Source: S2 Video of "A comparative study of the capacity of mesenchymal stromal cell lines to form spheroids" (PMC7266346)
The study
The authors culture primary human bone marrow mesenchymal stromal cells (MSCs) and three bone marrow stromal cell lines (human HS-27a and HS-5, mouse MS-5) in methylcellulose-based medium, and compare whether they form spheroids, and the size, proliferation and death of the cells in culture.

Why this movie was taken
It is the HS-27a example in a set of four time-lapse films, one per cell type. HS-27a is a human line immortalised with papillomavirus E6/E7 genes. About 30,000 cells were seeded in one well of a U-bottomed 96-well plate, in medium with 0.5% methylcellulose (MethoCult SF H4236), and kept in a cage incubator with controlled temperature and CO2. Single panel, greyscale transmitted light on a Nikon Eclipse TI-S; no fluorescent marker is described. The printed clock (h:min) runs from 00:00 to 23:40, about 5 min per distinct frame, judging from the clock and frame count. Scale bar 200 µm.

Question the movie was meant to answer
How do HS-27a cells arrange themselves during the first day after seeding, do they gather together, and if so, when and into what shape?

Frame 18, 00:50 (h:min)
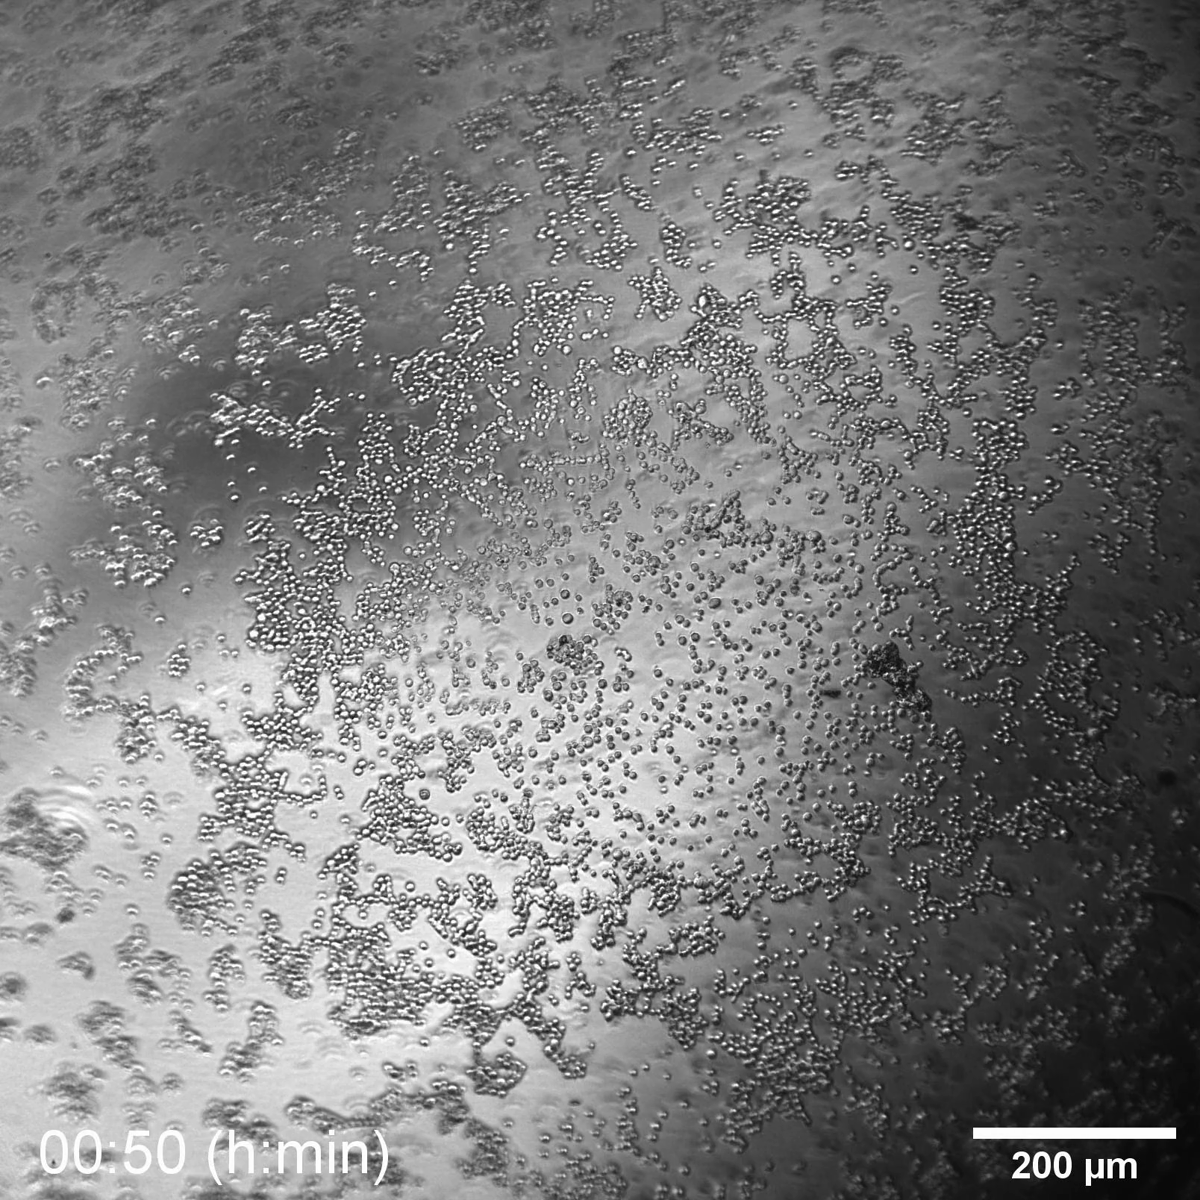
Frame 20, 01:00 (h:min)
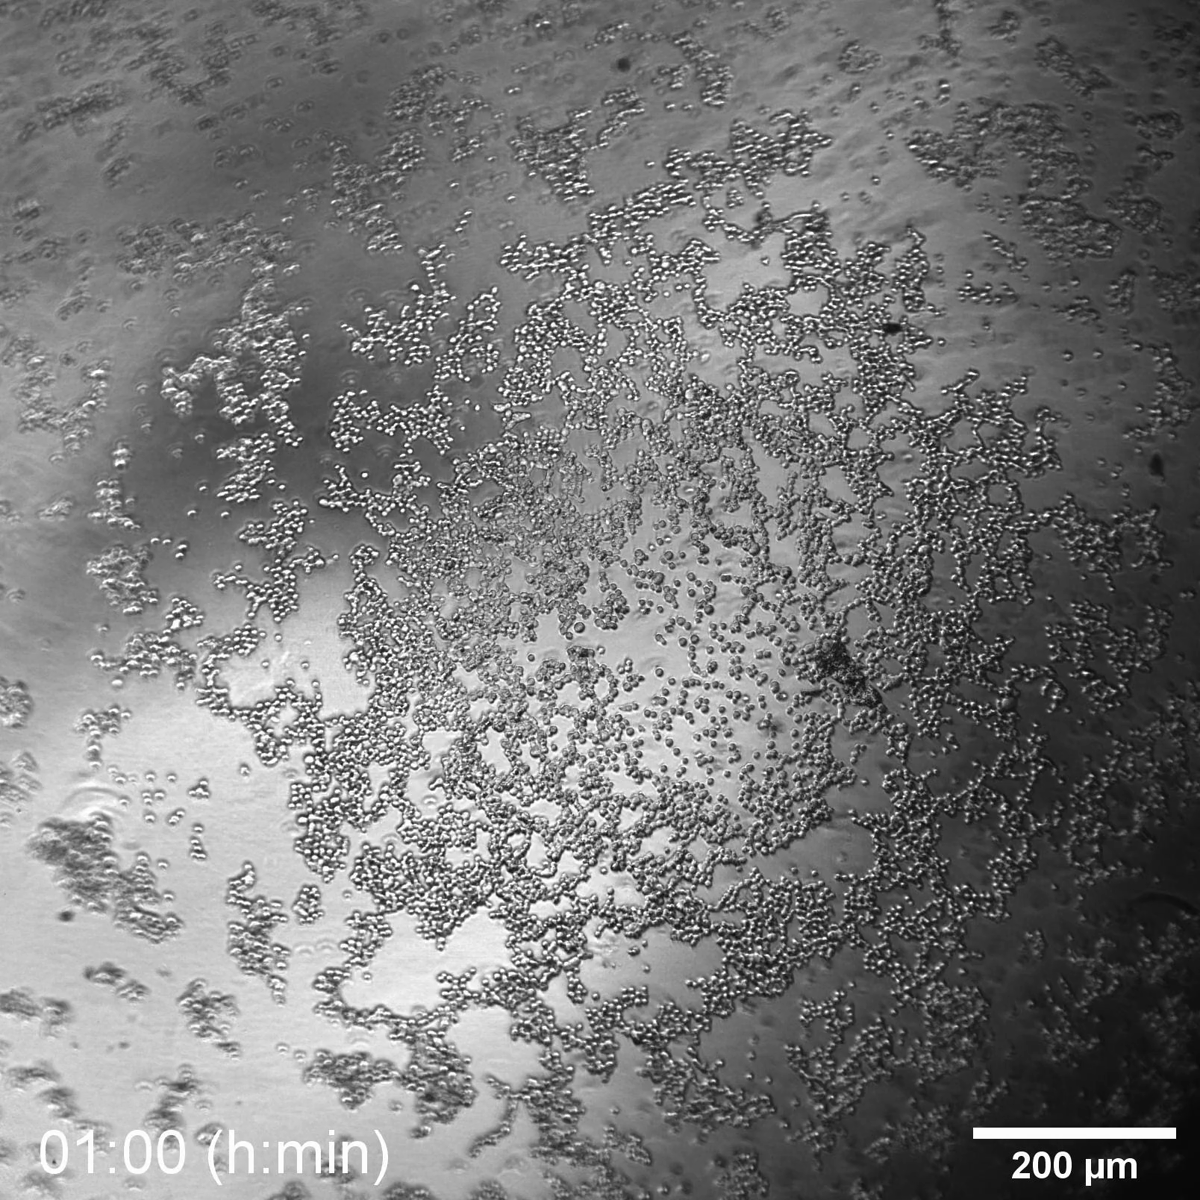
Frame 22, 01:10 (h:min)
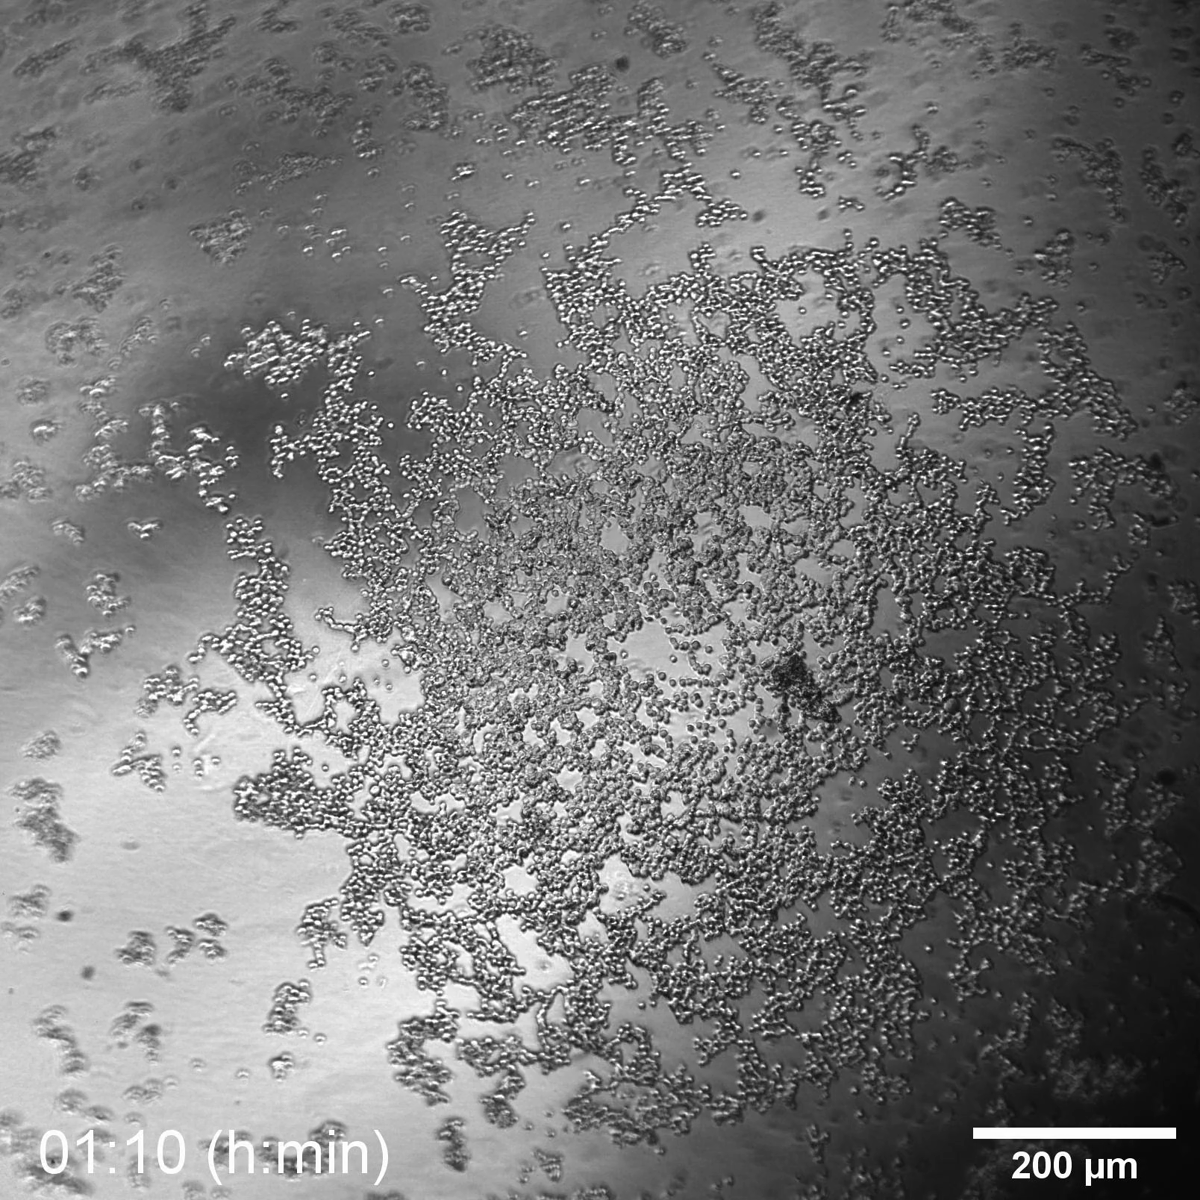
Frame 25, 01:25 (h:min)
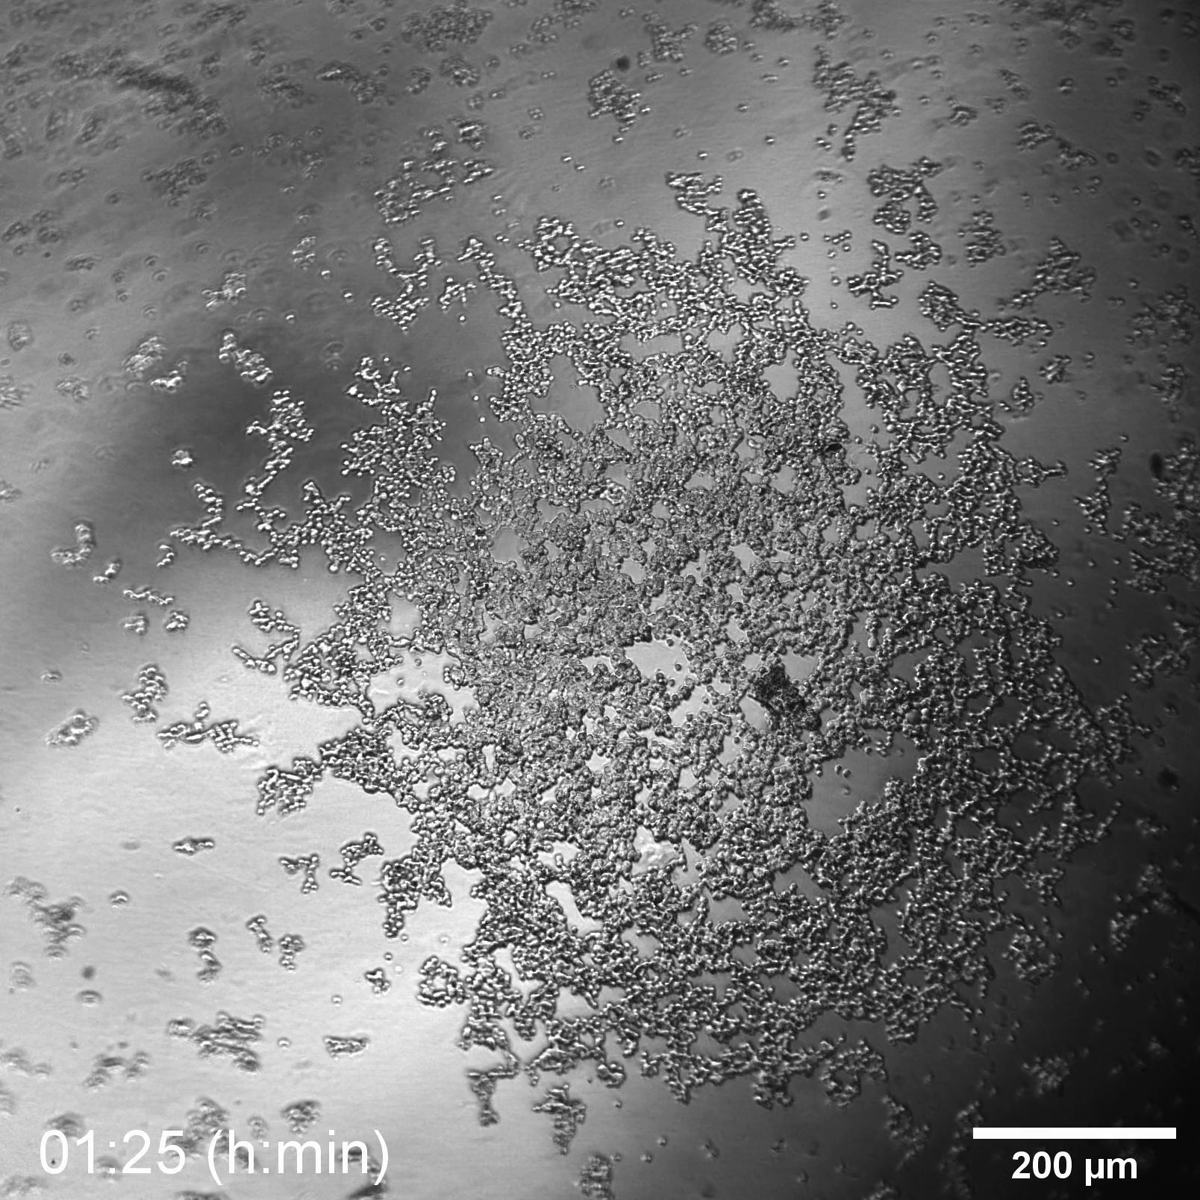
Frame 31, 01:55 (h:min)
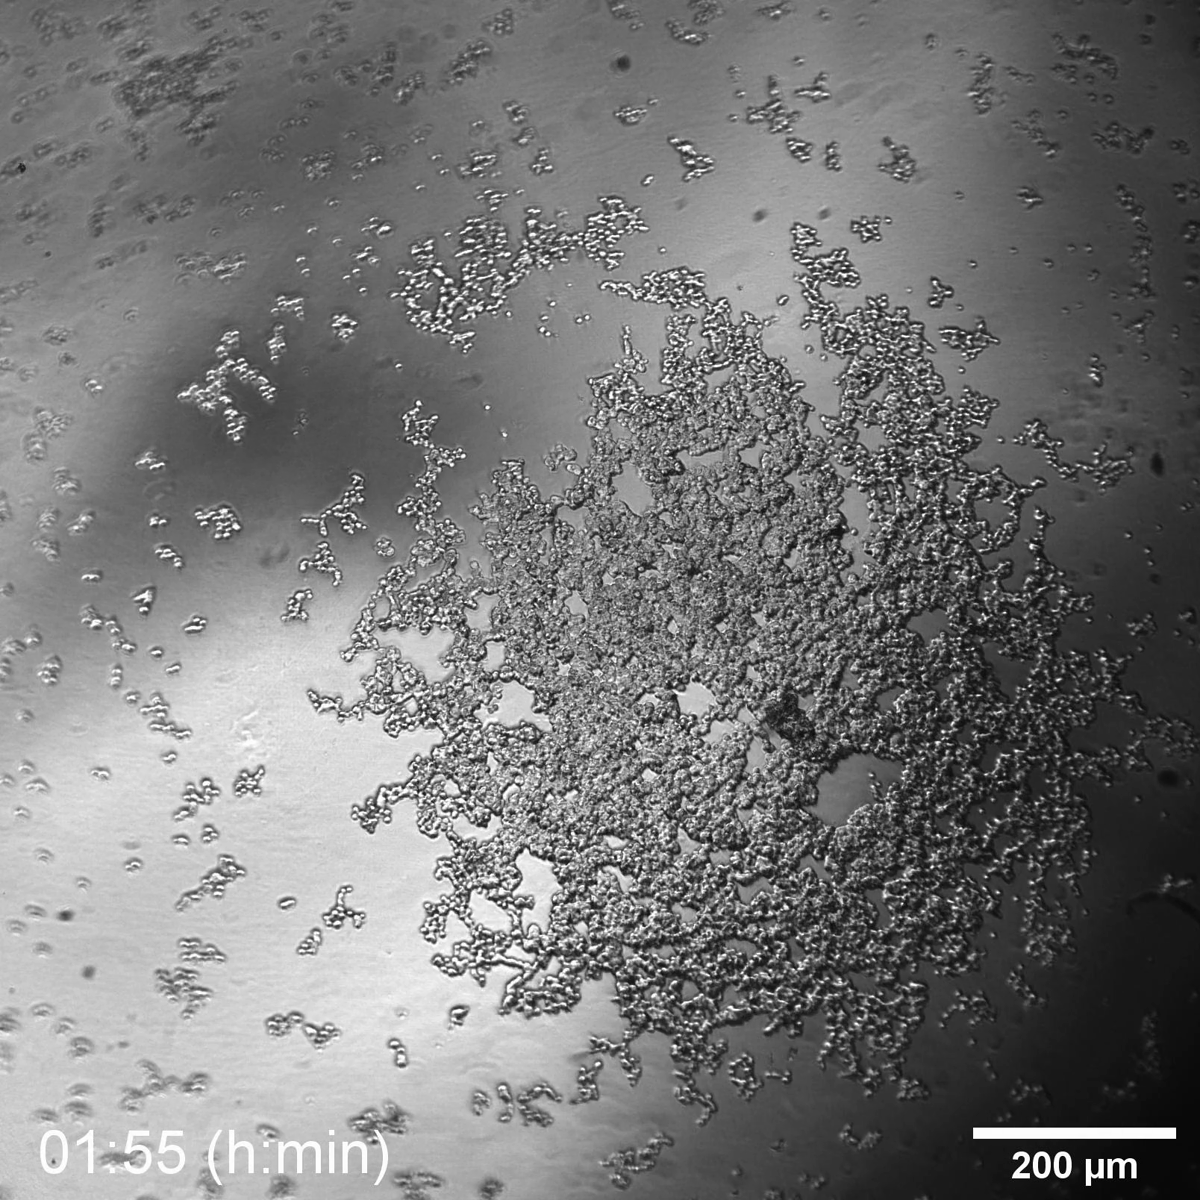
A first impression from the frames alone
The dark clump goes in, is pulled back outward for over 2 h, then returns in 5 min. Seen in frames: the clump moves inward until about 01:25. It then drifts back outward (toward lower right) while the sheet contracts, reaching its outermost point around 03:45-04:10. In the single step 04:10-04:15 it jumps about 100 µm back, to near or beyond its 01:25 position. The clumps high on the wall do not move in that step, so the stage did not shift. The slip therefore undoes, in one frame interval, displacement built up over more than two hours. Inference: this looks like load and release. Internal tension pulled the sheet toward an anchored lower-right patch, off the point where free rafts converge, and the anchor then failed. Downhill sliding of a freed disc and elastic recoil of stretched contacts are both possible. The later decay in speed fits either a flattening slope or relaxation.

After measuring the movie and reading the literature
A cell sheet abruptly slides to mid-well
In one of four filmed wells, a contracting sheet of human bone marrow stromal cells drew in around a point about 0.2 mm away from where loose cells were gathering, then slid almost rigidly about 100 µm toward that gathering point within five minutes; what had held it was not seen.

What cannot be tested comes first. Adhesion and force were not imaged, there is one HS-27a well, and frames are 5 min apart. The cause of the hold and of its release is therefore inference.

The event itself is real. A dark clump embedded in the sheet moves inward until about 01:25, drifts back toward lower right by 75-90 µm, mostly before 03:00, and after a plateau jumps about 100 µm at 04:10-04:15. Marks on the plastic stay within about 1 px, and loose cells beside the disc continue on their slow inward paths. It is neither a stage shift nor a flow. A centroid scan over nearly the whole of all four movies finds no other step above 29 µm, so the slip is 1 of 4.

The displacement map separates slide from recoil. Recoil of stretched sheet would be graded and would change its length. Instead 575 of 585 matched points share a translation of about 97 µm with a 4° turn, and strain stays at -1.6%, as in the step before. The disc moved toward the point where loose cells converge, probably the low point of the U-shaped well, went another 26 µm in the next step and settled. It overshot its 01:25 position rather than retracing its path.

Before the slip the sheet contracted about 34% per axis around a focus 115 µm from its centroid and about 215 µm from the loose-cell point. Afterwards the focus lay 14 µm from its centroid. That change suggests resistance to sliding was lost. It does not show a local anchor: strain near the focus is the same as far from it, a closing hole lay there, and HS-5 also contracts 73 µm off its centroid without slipping. No residue or tether is visible. Attachment to the plastic remains the leading idea, at about 55%; uneven friction or an unseen knock are live rivals. "Load and release" holds only as hold and release; stored elastic stretch of the sheet is not supported.

In S4, MS-5 contracts toward a far off-centre corner and never slips in the scanned frames; S1 and S3 stay within about 85 µm of their loose-cell points.

The source text and figures examined do not mention the slip. The nearest paper opened notes sideways gravity in concave wells and abrupt changes when clusters attach or detach; holding and sliding of a whole aggregate was not found. It is an ordinary mechanical event, useful chiefly as a caution that position and early shape in such wells may not reflect cell behaviour alone.

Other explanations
1. Off-centre focus from uneven friction, thickness or closure of the hole, with no true attachment; the disc slid once compact (about 25%). For: no low-strain zone, hole at the focus, HS-5 focus also off its centroid. Against: a disc stationary for over an hour that then moves 97 µm in 5 min implies a threshold.

2. Elastic recoil of the sheet graded from an anchor (about 5%). For: sudden and roughly opposite to the drift. Against: no strain change at the slip, 1.1 px residual, overshoot, 19° mismatch. Recoil of a few contacts giving a rigid disc its first push is not excluded.

3. Outside disturbance such as a knock or vibration as trigger or cause (about 12%). Loose cells and wall clumps do not jump, but a brief knock that only freed the disc would leave no trace.

4. Tether pulling from the upper left (about 3%). Against: left arms move with the disc and the faint network bunches against it.

5. Stage shift or splice (under 1%). Fixed marks stay and loose cells continue.

Attachment that failed takes the remaining 55%.

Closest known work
Nearest opened: PMC6023212 (passages), image-based monitoring of aggregation in flat agarose microwells. Same: time-lapse of compaction; it says gravity moves cells sideways in concave wells, and that clusters attaching or detaching give abrupt changes in circularity. Left as new: a whole aggregate held off-centre, then sliding rigidly.

PMC7787963 (opened, passages): fibroblasts compact within 24 h in U-bottom ultra-low-attachment wells. Differs: no hold or slip in the passages read.

PMC7001941 (opened, passages): aggregates on adhesive versus non-adhesive gel. Differs: flat gel, many aggregates.

PMC13274700 (abstract only): fibroblast sheets contract anisotropically on detachment; here strain does not change at the slip.

PMC7370299 (abstract only): aggregates contract to spheroids over 24 h; no slip mentioned.

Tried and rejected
Rejected by test: stage shift, bulk flow, graded recoil of the sheet. Withdrawn after a check: the earlier reading of the 3.6 µm track as an immobile held patch, because a hole lay there and strain is not reduced around it. Failed runs: a whole-frame mask mixed loose cells with the sheet, a looser mask crashed, the first all-movie scan returned nothing. Single-step contraction foci scatter widely when strain is small, so cumulative tracks are used. The half-resolution scan fitted the slip poorly (15 matches); its size comes from a check and agrees with the mask centroid, 98 µm.

